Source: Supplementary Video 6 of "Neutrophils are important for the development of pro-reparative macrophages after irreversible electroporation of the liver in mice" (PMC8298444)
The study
The authures apply short, high electric field pulses (1500 V/cm), a non-thermal way of killing tissue, to the left liver lobe of anaesthetised mice. They film the exposed liver and examine how neutrophils and other innate immune cells respond.

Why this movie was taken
It is part of the description of the tissue soon after IRE, here about 30 minutes after treatment. Intravital laser scanning microscopy, 25x objective, in LysM-eGFP mice: green is neutrophils (eGFP); red is Evans Blue dye given intravenously to show vessel contents. Single panel. Coloured lines appear to be cell tracks, coloured by time according to the bar at lower right. Playback is sped up about 5x; frame interval not stated. Scale bar 20 µm. Identification follows file order; the tracks are not mentioned in the legend. If the numbering is off, red would instead be PECAM-1 antibody on vessel walls and the time after IRE would differ.

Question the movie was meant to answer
What is the state of blood flow in the microvessels of the treated tissue, and how do neutrophils move relative to these vessels?

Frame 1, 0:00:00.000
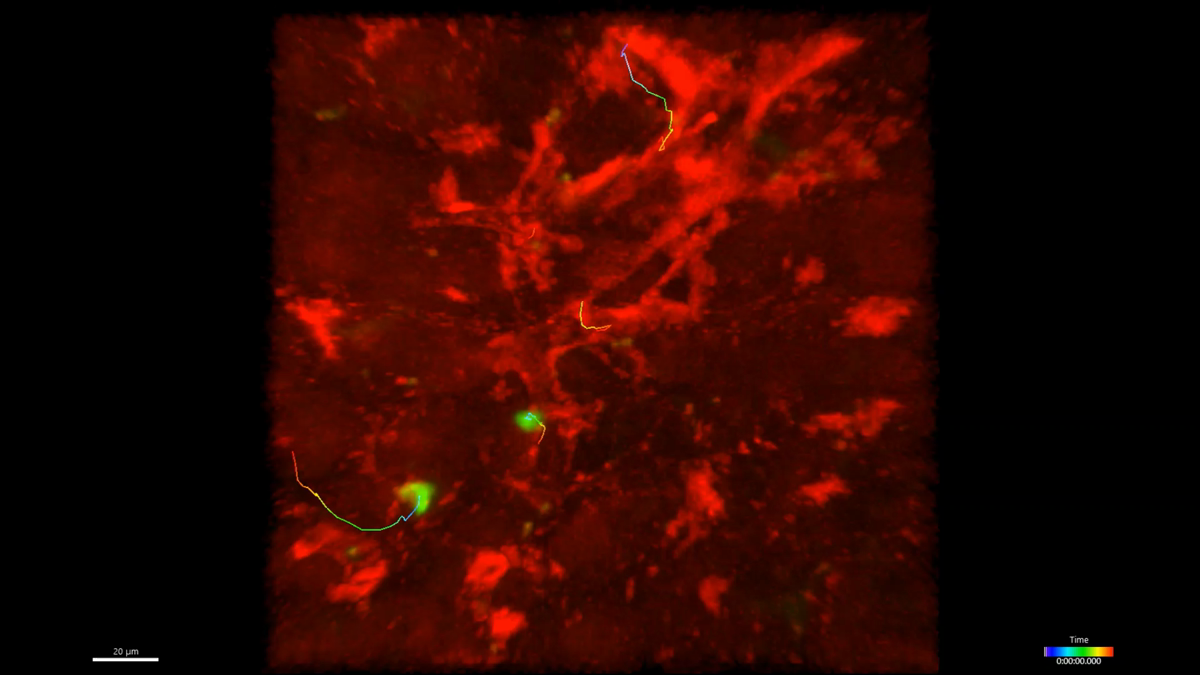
The liver lobe filmed here is built from plates of hepatocytes separated by sinusoids, narrow capillaries with a thin, fenestrated endothelium. Normally blood runs through these as one connected mesh, and patrolling neutrophils are carried in it or crawl along the wall. Evans Blue binds plasma albumin, so it should outline every perfused channel; LysM-eGFP marks neutrophils brightly and macrophages and monocytes more weakly (PMC7527534). IRE permeabilises cell membranes without heating, and the movie asks whether these vessels still carry blood and whether neutrophils depend on them to move.

About 30 minutes after treatment, dye fills a branching set of channels in one part of the field, while elsewhere it sits in ragged patches with no visible connection. This does not by itself mean blocked vessels: an imaged volume cuts a three-dimensional mesh into pieces, and untreated liver filmed in the same study, with a PECAM-1 label, is at least as patchy. Histology soon after IRE reports congested and dilated sinusoids (PMC5117758). The diffuse haze may be leaked dye or tissue background. A still frame cannot show flow.

Only two bright neutrophils are present, one rounded, one irregular and probably polarised. The overlaid tracks preview later movement; the longest skirts a dimly dyed arch, so it cannot be read as crossing tissue without vessels. If the label were PECAM-1 instead, the gaps would mean lost or unstained endothelium.

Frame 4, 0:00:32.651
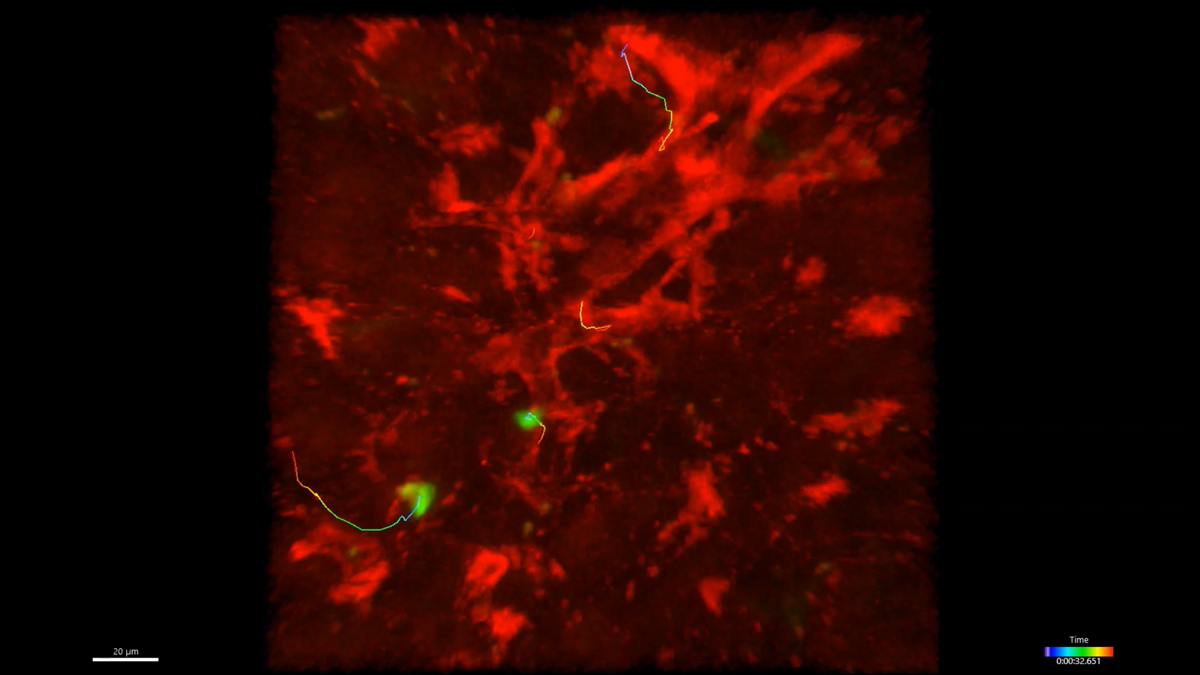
Both neutrophils are holding their position over these roughly 33 seconds: each shifts by about a micrometre or less and changes outline only slightly. Neutrophils crawling toward sterile damage in skin average about 8 µm per minute (PMC7683517), or some 4 µm in this time, so these two are probably adherent, wedged in a narrow space or pausing between steps. A cell loose in a flowing sinusoid would normally be swept away within seconds, so their staying put argues against free transport by blood, although firm adhesion could hold them even under flow.

The Evans Blue channels and patches keep their layout, with no dark gap filling with dye. This says little about flow: volumes this far apart would miss passing blood cells, and a steadily perfused vessel would look as constant as stagnant plasma. The haze between vessels drops by about an eighth, and the channels dim too. Untreated liver recorded in the same study also fades from its first volumes, so photobleaching is more plausible than a vascular change or a shift in focus.

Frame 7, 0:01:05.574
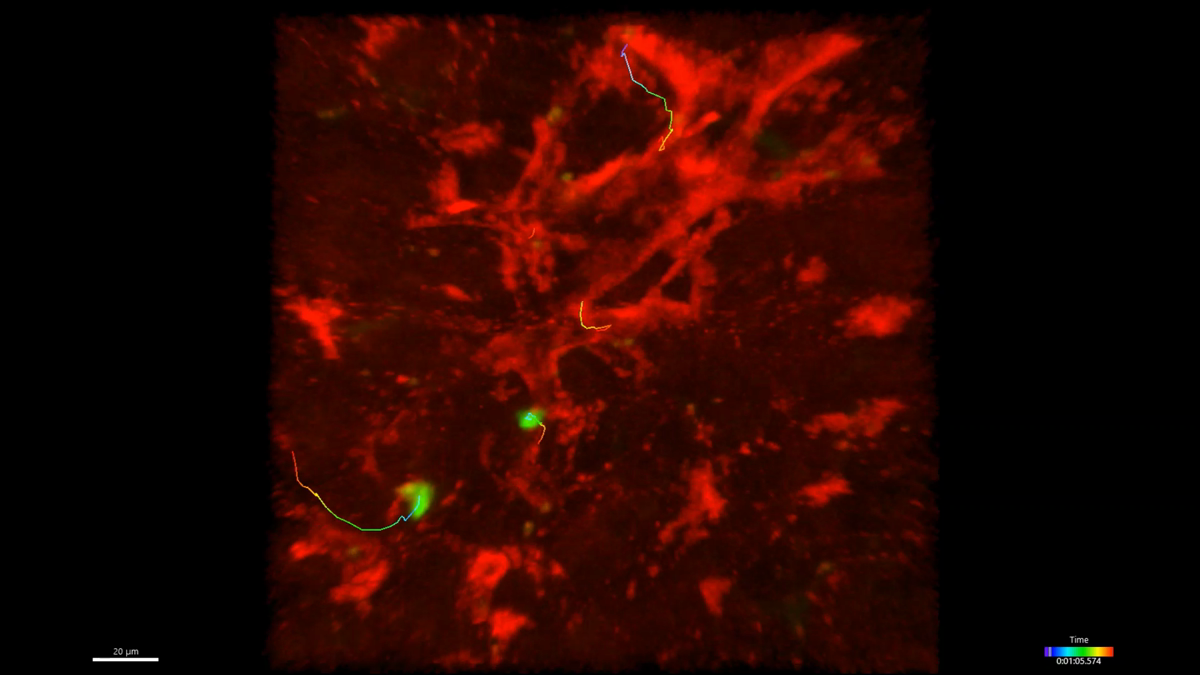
Both neutrophils stay arrested for a second interval of about 33 seconds, again shifting by no more than about a micrometre. The rounded cell becomes slightly more compact, while the irregular one keeps its curved, lopsided shape. Small outline changes without displacement suggest cells held by adhesion or confinement, perhaps still remodelling their actin cortex, although a slight change in focus could also alter the outline. Neither cell has yet made a clear step along its plotted path. The fainter LysM-eGFP cells also stay in place.

The Evans Blue layout does not change apart from a further slight dimming of the haze: the same channels end at the same points, and the isolated patches neither refill nor drain. No halo spreads from their edges, so there is no visible new plasma leak over this minute, though earlier leakage may already have evened out. Stagnant plasma and steady flow would both give this picture at one volume every 33 seconds.

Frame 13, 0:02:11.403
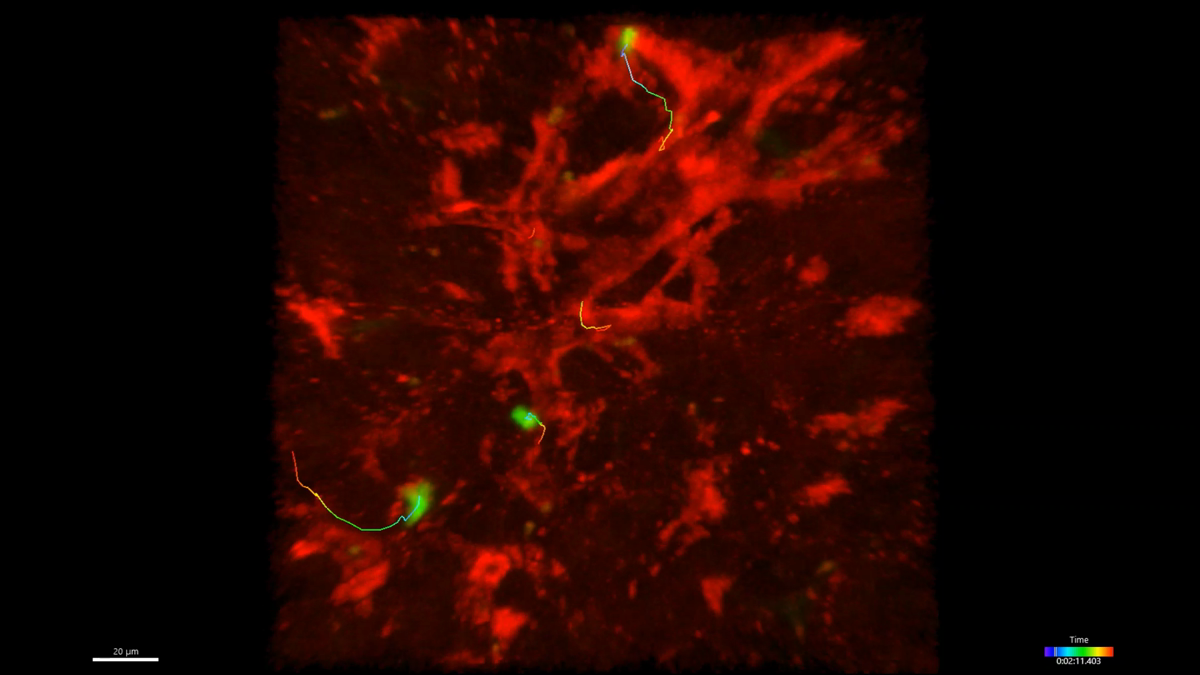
A third neutrophil has joined the field, so cells can still reach this treated tissue. It is absent at 1:05, appears about 33 seconds later at the field's edge, overlapping the end of a dye-filled channel, and is still there at 2:11, brighter and slightly longer. It lies only some 5–8 µm inside the border, a distance a crawling neutrophil could probably cover between volumes. It could also have risen from deeper tissue, or been carried in by flow and then caught, so its arrival alone does not prove perfusion. Its persistence favours adhesion or crawling over free transport.

The rounded neutrophil has shifted about 2 µm and become more elongated, probably an early protrusion, but it heads away from the later part of its track, so this looks like probing rather than committed migration. The irregular cell narrows and lengthens almost in place. The Evans Blue channels and isolated patches keep their layout, which fits stagnant plasma and steady flow equally well.

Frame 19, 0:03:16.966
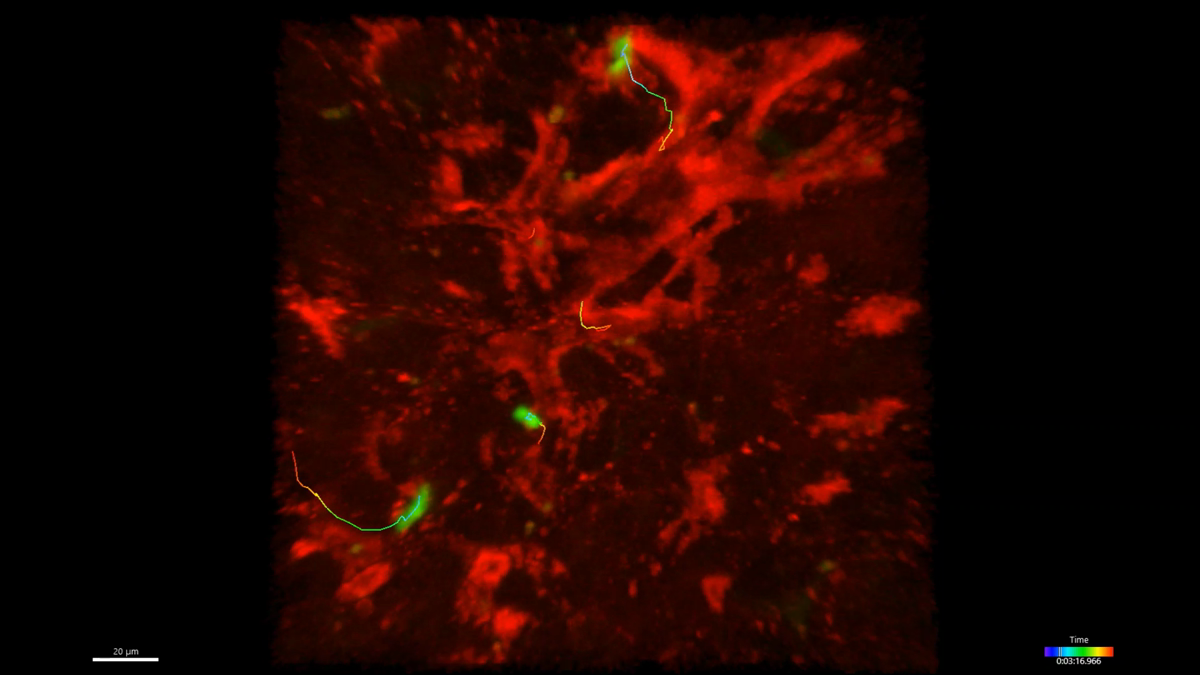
The newly arrived neutrophil is pushing a front into the treated tissue. Its centre advances about 5 µm in 65 seconds and it stretches inward beside the end of a dye-filled channel, with its front reaching several micrometres further than before. Blood flow would carry a loose cell far faster, so this gradual advance with a change of shape points to actin-driven movement; whether it is committed or only probing is not yet clear. The projected view cannot show whether it is inside the vessel or just outside it.

The irregular neutrophil becomes slender, and the end nearest its later path extends by 2–3 µm while the rest stays almost in place. It is probably forming a leading edge or squeezing into a narrow space. The rounded neutrophil shifts back only about 1 µm, which supports the earlier reading of probing.

The Evans Blue channels and patches keep their layout. The neutrophils move and reshape without a visible change in the vessels, but flow inside them is not measured, so this does not show that crawling is independent of it.

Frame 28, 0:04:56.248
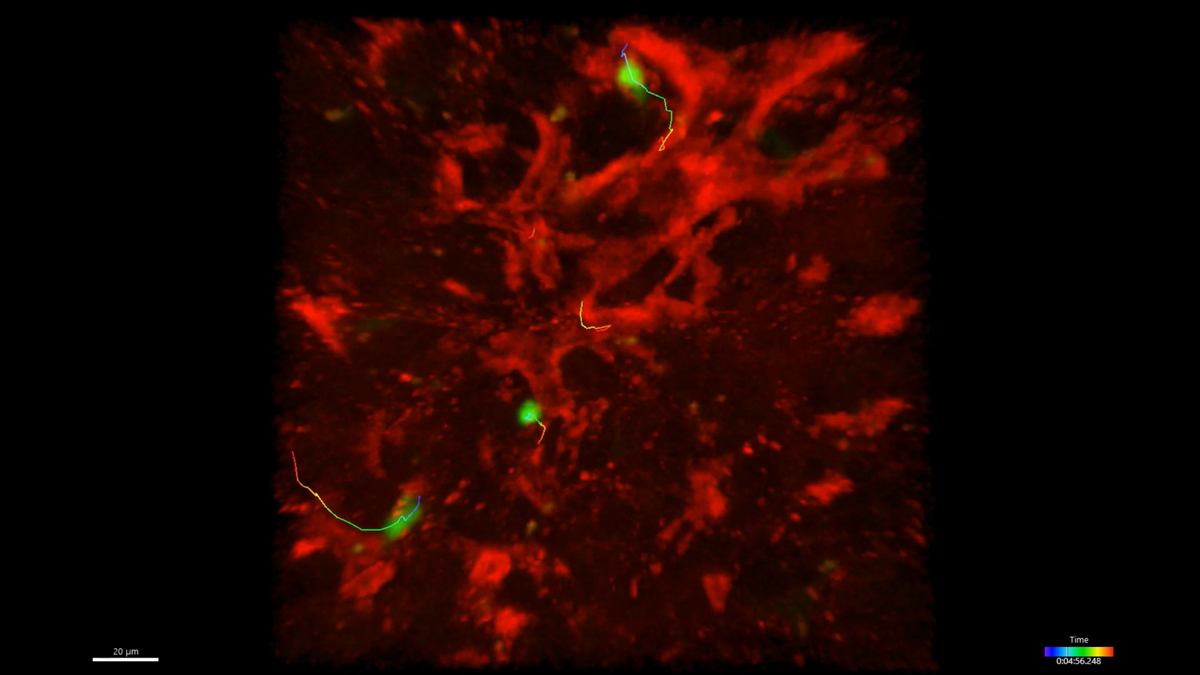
The newly arrived neutrophil now crawls in a stretch-and-contract cycle. It first draws back into a compact shape near the field's edge, then extends inward. Over the last 33 seconds its body follows and rounds up, ending about 7 µm deeper into the tissue. This is what actin protrusion at the front followed by myosin contraction at the rear would produce. Its pause, reversal and advance argue against passive transport in blood, and it moves beside the dye-filled channel, although depth could hide whether it lies inside a vessel.

The irregular neutrophil has also begun to migrate: its body moves about 4–5 µm toward the end that extended earlier, mostly in the first 33 seconds, supporting the leading-edge reading. The rounded neutrophil instead retracts its protrusion and stays within about 2 µm, so it has still not committed.

The Evans Blue channels and patches show no refilling or draining while the cells move; whether blood flows through them remains untested.

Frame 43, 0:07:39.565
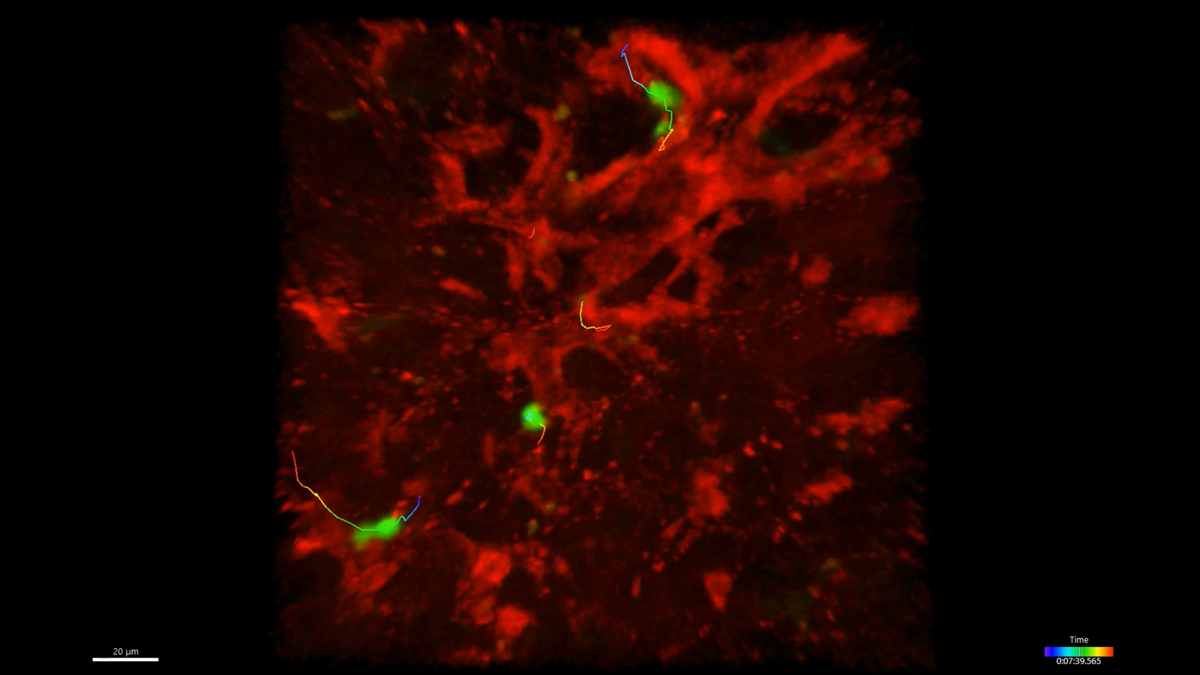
Two of the three neutrophils are now clearly migrating, each with a front that leads and a body that follows. The neutrophil that arrived later moves about 5 µm, then slows while a small LysM-eGFP lobe appears some 11 µm ahead and brightens over the last minute. Its body then follows, ending about 11 µm from where it began. No eGFP is visible between body and lobe, so the lobe may be a leading front joined by a bridge too thin to see, part of the cell rising into better focus, or even a separate cell.

The irregular neutrophil barely moves for about 65 seconds, then speeds up to roughly 6 µm per minute with a two-lobed, elongated body. It leaves a small dye pocket, crosses a stretch with little dye and reaches the rim of a dimly dyed arch. It is therefore away from the bright channels, but a faint or collapsed vessel along its path cannot be excluded.

The rounded neutrophil extends toward its later path and retracts, so it is still probing. The Evans Blue channels hold their main layout while the cells move.

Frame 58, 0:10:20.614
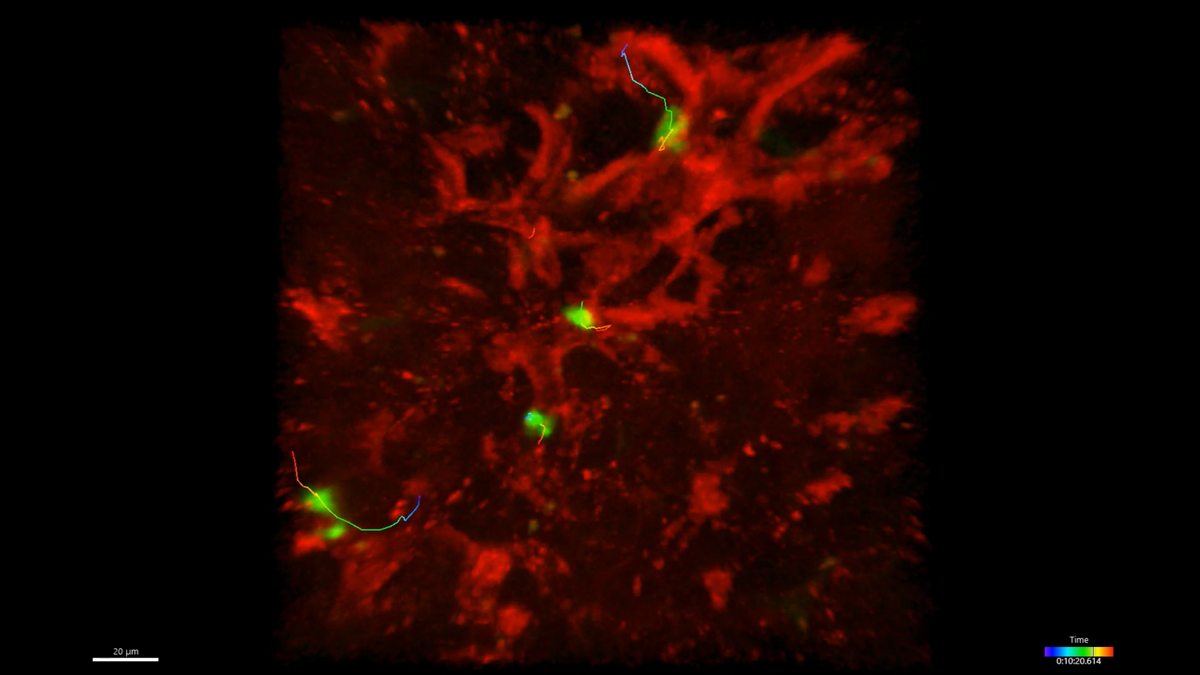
A fourth neutrophil has entered the treated tissue, away from its visible edge. It emerges at about 8:12 as a small spot beside the end of a dye-filled channel, enlarges over the next 33 seconds, then moves some 5 µm across that end. This gradual emergence suggests crawling up from deeper tissue or squeezing out of a vessel; delivery by flow followed by arrest is less likely but possible. From 9:49 a weak, diffuse LysM-eGFP signal also builds in another dye-filled limb, where the dye itself does not brighten, probably a further neutrophil still deep in the tissue.

The third neutrophil merges with the lobe ahead of it into one cell about 18 µm long, then gathers some 11 µm further on, so the lobe was very likely its leading front. The irregular neutrophil averages about 6 µm per minute, with about 6 µm in its fastest 33 seconds, turns sharply, then stretches into two lobes. Its front lobe grows while the rear shrinks, probably because the tail is slow to release. It travels along the rim of a dimly dyed arch. The formerly rounded neutrophil now keeps a protrusion toward its later path for about two minutes, shifting 2–3 µm, perhaps beginning to commit.

The main Evans Blue layout persists; flow is not measured.

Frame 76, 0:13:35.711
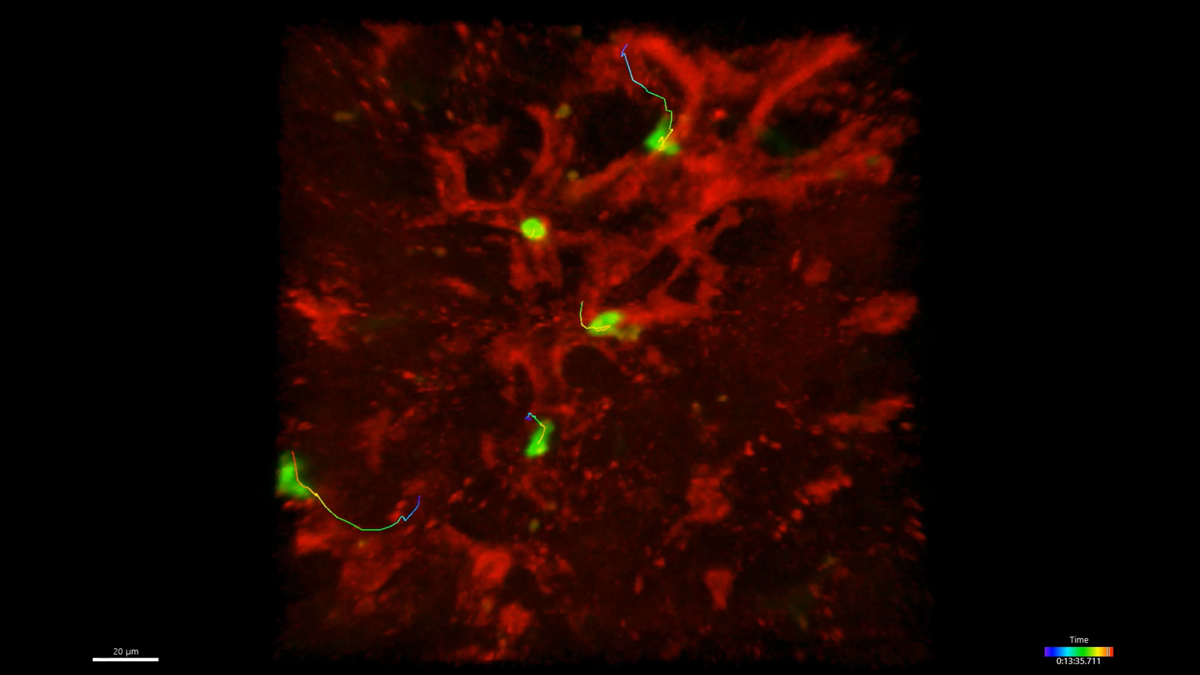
A fifth neutrophil has emerged in the treated tissue, over a branch point of the dye-filled network. Its weak, diffuse LysM-eGFP lies first in a dye-filled limb just below that point; at about 11:25 a small spot appears at the branch, brightens sharply within 33 seconds, and enlarges almost in place to a round cell about 7–8 µm across while the signal in the limb fades. This sequence suggests a cell crawling up from deeper tissue, along or beside that limb; arrest from flowing blood would probably show a whole cell at once.

The formerly rounded neutrophil has now committed: it extends along its later path, then shifts its body about 5 µm. The fourth neutrophil turns and crawls about 8 µm along the channel, with a thin, dim extension ahead that is probably its front. The irregular neutrophil loses its rear lobe within 33 seconds, supporting delayed tail release, then slows to about 3 µm per minute as it reaches the field's edge. The third neutrophil stretches, then compacts, advancing only about 4 µm.

A short channel segment near the fifth cell brightens slightly while the main trunk dims, so that two dyed branches look more joined. This could be dye entering a channel or a small change in the depth viewed; flow is not measured.

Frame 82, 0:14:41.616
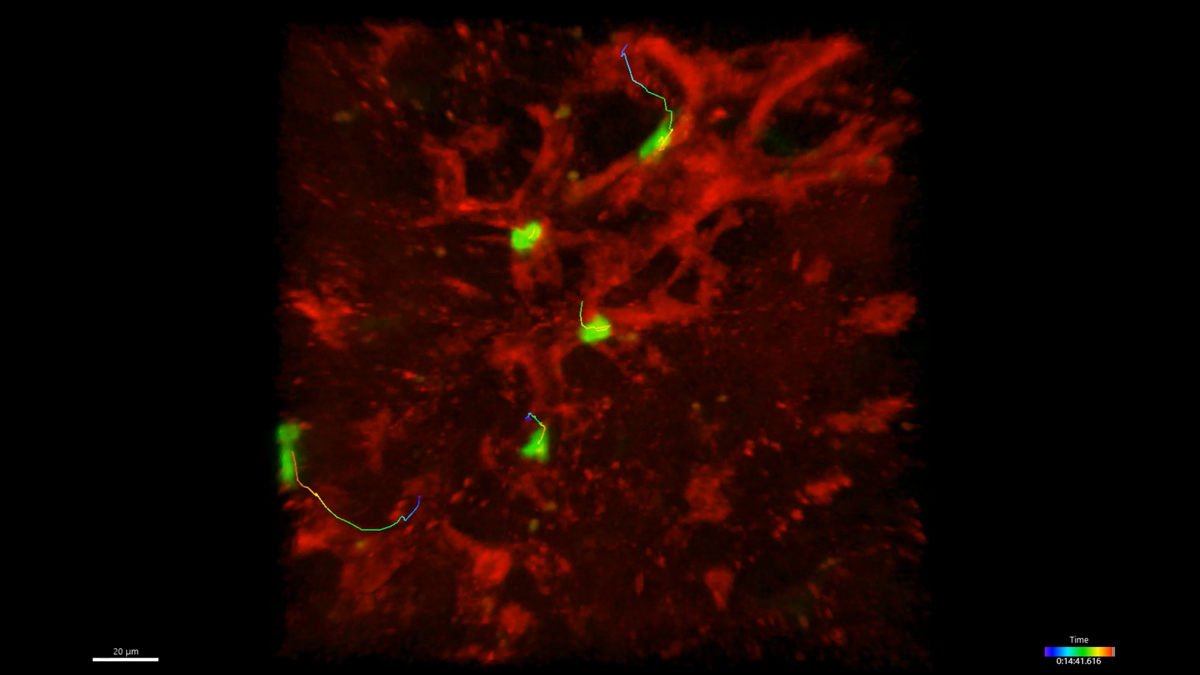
The fifth neutrophil has polarised and started to crawl, so it was not simply lodged at the branch point. Its round body first bulges to one side, then becomes two-lobed as its centre shifts about 3 µm. The fourth neutrophil reverses: its dim extension disappears and its body draws back 3–4 µm into a compact shape, so the extension was either a front it abandoned or a trailing end.

The irregular neutrophil turns along the field's border and pushes a distinct lobe about 9 µm ahead of its former front while its body lags, repeating its earlier two-lobed stretch. The committed neutrophil advances only 1–2 µm but broadens and sends out a side protrusion, probably sampling a new direction. The third neutrophil stretches along a dye-filled channel.

These cells head in different directions and one reverses, while the Evans Blue layout does not change, which suggests self-propelled movement rather than transport by a shared flow.

